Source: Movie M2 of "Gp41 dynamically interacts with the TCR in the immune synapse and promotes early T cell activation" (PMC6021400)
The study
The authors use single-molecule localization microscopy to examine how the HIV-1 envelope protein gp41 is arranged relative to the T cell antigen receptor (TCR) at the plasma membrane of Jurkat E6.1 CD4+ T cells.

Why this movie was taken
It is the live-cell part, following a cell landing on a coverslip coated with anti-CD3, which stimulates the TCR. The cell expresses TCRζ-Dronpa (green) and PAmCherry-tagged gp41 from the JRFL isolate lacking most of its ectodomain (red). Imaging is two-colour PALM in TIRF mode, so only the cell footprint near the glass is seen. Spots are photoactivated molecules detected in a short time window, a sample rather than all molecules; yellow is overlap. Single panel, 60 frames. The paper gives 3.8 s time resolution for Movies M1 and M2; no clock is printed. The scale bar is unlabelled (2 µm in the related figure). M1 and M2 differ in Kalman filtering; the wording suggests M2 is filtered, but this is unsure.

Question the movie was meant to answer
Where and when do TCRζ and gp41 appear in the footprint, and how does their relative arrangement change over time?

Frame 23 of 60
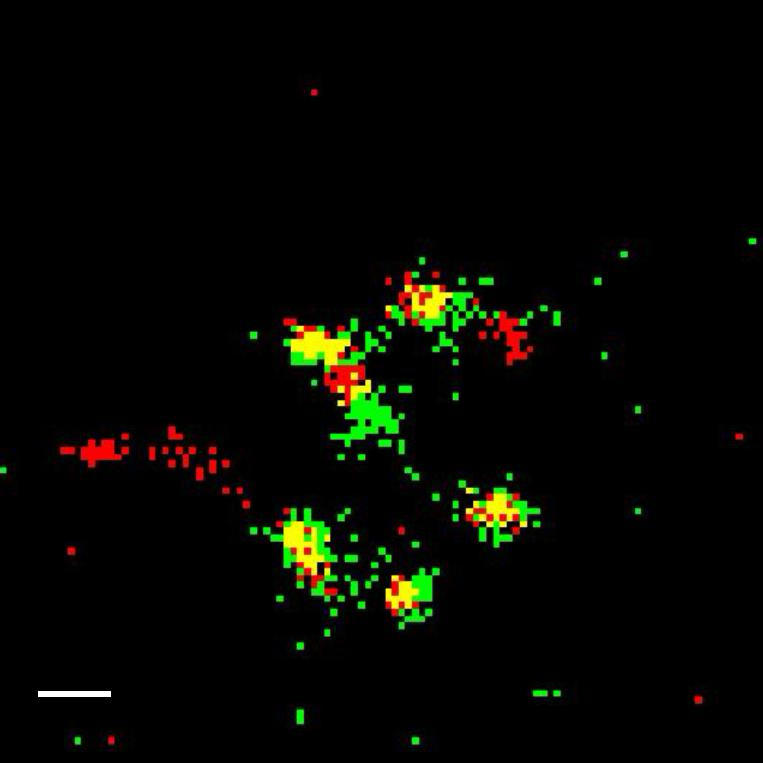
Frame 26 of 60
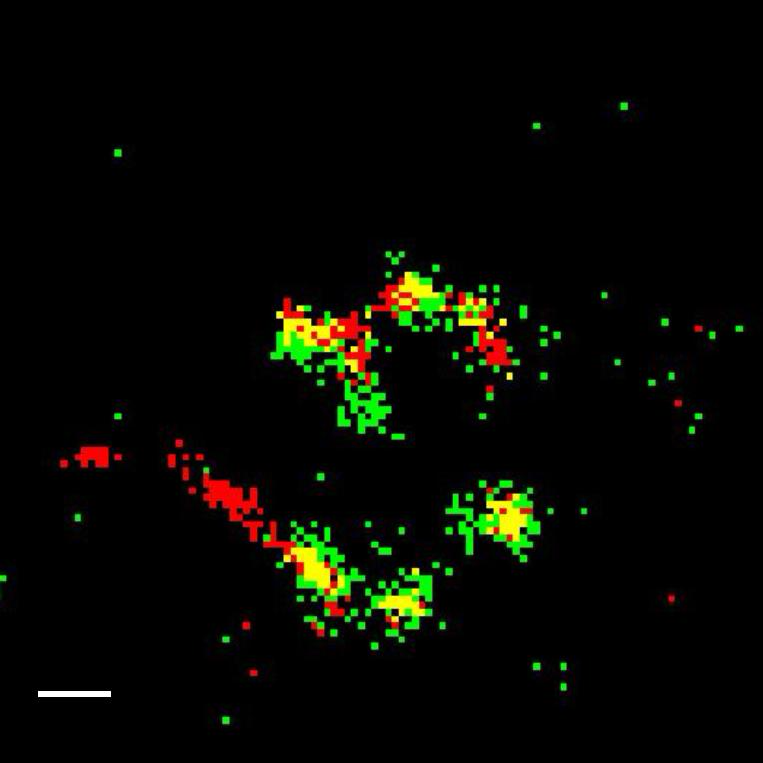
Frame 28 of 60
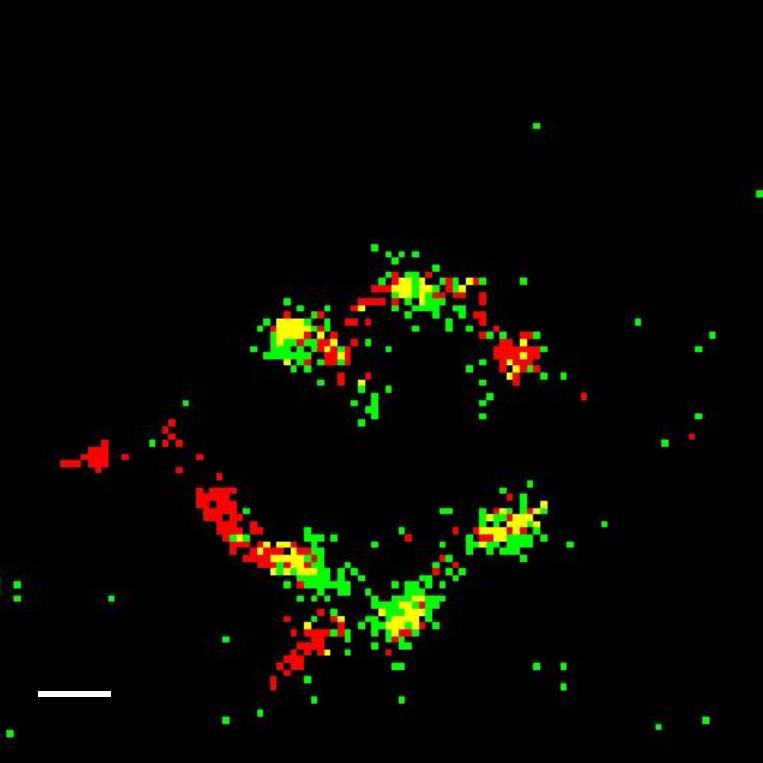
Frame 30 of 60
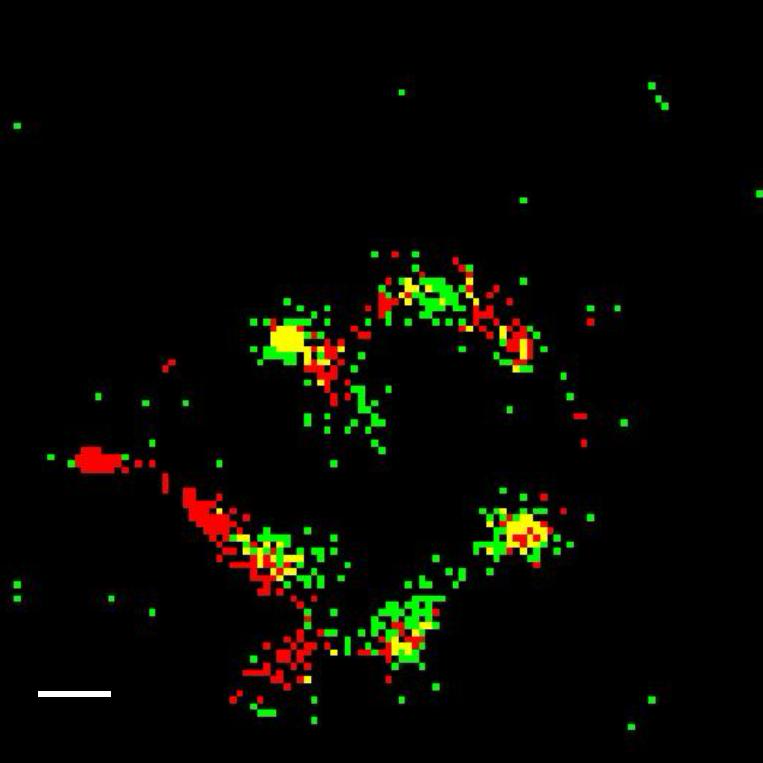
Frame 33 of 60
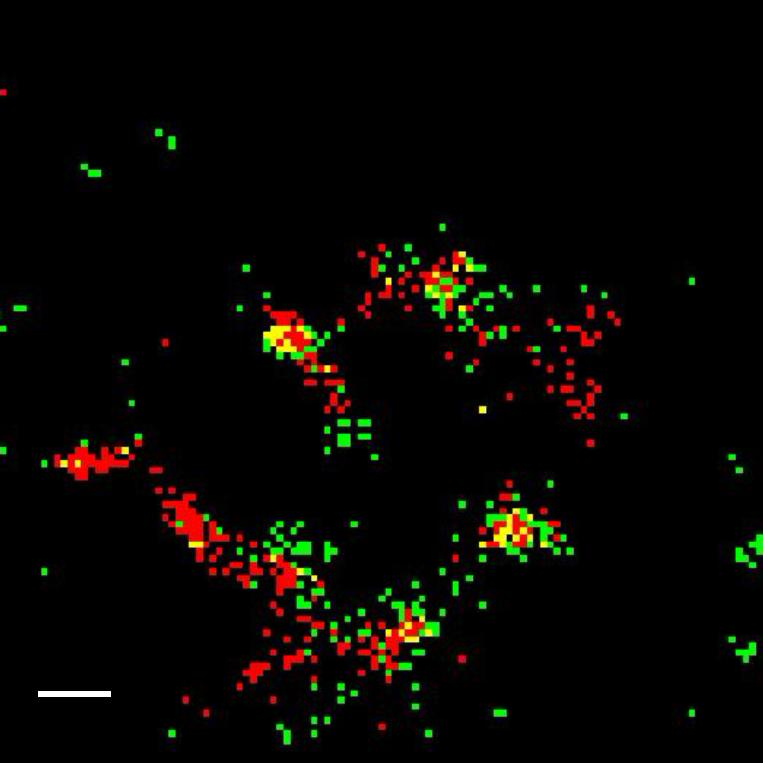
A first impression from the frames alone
A compact gp41 node outside the main footprint stays in place for over 2 minutes with almost no TCRζ. Seen in frames: from about frame 23 a dense gp41 group, mostly about 1-1.5 µm across, recurs at nearly the same place to frame 58 (about 133 s), moving only about as much as the upper-left cluster. The link to the cell fills, breaks and refills several times without the node leaving. TCRζ is almost absent there even at frames 23-30, when it is plentiful elsewhere, so Dronpa depletion cannot explain the early absence. Inference: the membrane is held at the glass without a detectable TCRζ cluster, on a surface designed to capture TCR. It could be a protrusion tip, a retraction-fibre remnant, a membrane nanotube end, shed gp41 membrane or part of a neighbouring cell. A structure that sorts gp41 from TCR would matter for how Env reaches cell-cell or particle-release sites.

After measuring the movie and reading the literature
HIV protein marks a receptor-poor T-cell outpost
In the one T cell filmed, a thin outlying strand carries a lasting patch of the HIV protein gp41 with almost no detected T-cell receptor while the receptor is plentiful in the main clusters, but without a membrane label neither the cause nor the kind of structure can be told.

No test available here can settle the cause. There is one cell, no membrane label, no fluorophore swap, and the only other movie is the same cell unfiltered. What follows describes one structure.

When this Jurkat cell lands on anti-CD3 glass, TCRζ and gp41 gather together in a ring of clusters. Beyond the lower-left edge lies a gp41 patch, found in 36 of 36 frames from 23 to 58, or about 12 independent windows. At frames 23-30 it held 123 gp41 cells and 1 TCRζ cell, while the upper-left cluster held 218 and 207. The unfiltered movie gives 170 and 0, against 394 and 351. Green signal is near its peak then, so neither filtering nor simple Dronpa exhaustion explains the gap. Of 30 gp41 patches in three independent frames, 7 had almost no TCRζ, and all 7 lay on this node and its strand.

The reader's account needs correction. The node is not fixed: it shifts 1.6 µm, as the upper-left cluster does, though their short-term steps do not agree. Its TCRζ is low, not zero: 15 cells appear at frames 31-38, above background. After that fading prevents judgement. Its history is longer: the strand is connected to the lower-left cluster at frames 8-10 but not at 6, 7, 11 or 12; its outer density shifts outward by frame 17, nearly vanishes at 20-22, and refills.

I favour an extension or new contact of the same cell, reached by gp41 with little TCRζ, at about even odds. The same group saw remote contacts form during spreading, but with TCR in them. I also tested whether newer areas generally hold less TCRζ. They did not clearly do so at frames 23-30 (p=0.12); they did at 31-38, when fading confounds the result. So retention of TCRζ in first contacts is an untested idea, and the early deficit belongs to one strand. Under-detection of sparse TCRζ in thin membrane is the main rival. The nearby image edge and broken link keep a neighbouring cell or shed membrane possible.

The source paper shows the strand without comment in the passages read: Figure 2D is this cell, rotated, with the red tip at the top. The text reports gp41-TCR separation with spreading, while its Discussion and fixed cells place gp41 centrally and TCRζ peripherally. This strand is the reverse. That mismatch is the useful point, but it is a count of one, and a modest instance of a separation already reported.

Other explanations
1. Detection or copy-number limit: thin membrane holds few TCRζ-Dronpa and is under-detected. About 25%. For: fast Dronpa fading is reported; some TCRζ appears at frames 31-38. Against: M1 green is near its peak (391-509 cells per frame) at 23-30 while the node has 0, and node R of 13-18 is only about half that of clusters with G of 20-39. Fluorophore swap missing.
2. Retraction-fibre remnant or shed gp41 membrane: about 10%. For: small, link breaks, disconnected at frames 11-12. Against: outward shift and refilling.
3. Neighbouring cell or nanotube end: about 8%. For: node lies about 2 µm from the left image edge, beyond which nothing is seen; the strand is disconnected at frames 6-7. Against: connection at 8-10 and outward order.
4. PAmCherry aggregate or debris: about 4%. Against: counts and position change with the strand.
5. Kalman or rendering artefact: under 2%. Only green was filtered and raw M1 agrees.
6. Colour misregistration: under 2%. The 0.75-1.5 µm ring held 6 green cells at 23-30; colours overlap at UL.

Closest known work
Nearest: PMC6021400 (source, opened). Same cell and structure shown in Fig 2D; reports gp41-TCR separation in general, not the node, and describes central gp41.
PMC5821895 (same group, opened in part): live SMLM of TCRζ-Dronpa and CD45, remote contacts on spreading, CD45 segregating outside TCR by about 230 nm. Differs: CD45 not gp41, nanometre scale, contacts hold TCR.
PMC3369929 (opened, passages): HIV buds with Env at filopodial tips of infected dendritic cells. Differs: virus-producing cells, no TCR.
PMC6334456 (opened, term search): Env trafficking at virological synapses; nothing found on TCR-poor protrusions.
PMC4270788 (opened, term search): no match.
PMC8222282 (abstract only): CD45 excluded from microvillus tips.
Left as new: a micrometre-scale gp41-positive, TCRζ-poor outlying strand in one cell, lasting over two minutes. Search was limited to titles and abstracts.

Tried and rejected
Kalman artefact: rejected. Simple Dronpa depletion before frame 30: rejected, green totals are near their peak then. M1 as a repeat: rejected, same cell. Literal immobility: rejected. General rule that newer areas hold less TCRζ: not supported at frames 23-30 (p=0.12), supported only at 31-38 where fading confounds it; my earlier wording of a footprint-wide rule was withdrawn. Stage drift versus cell movement: not separable, no fixed marker. Whole-image shift: inconclusive.

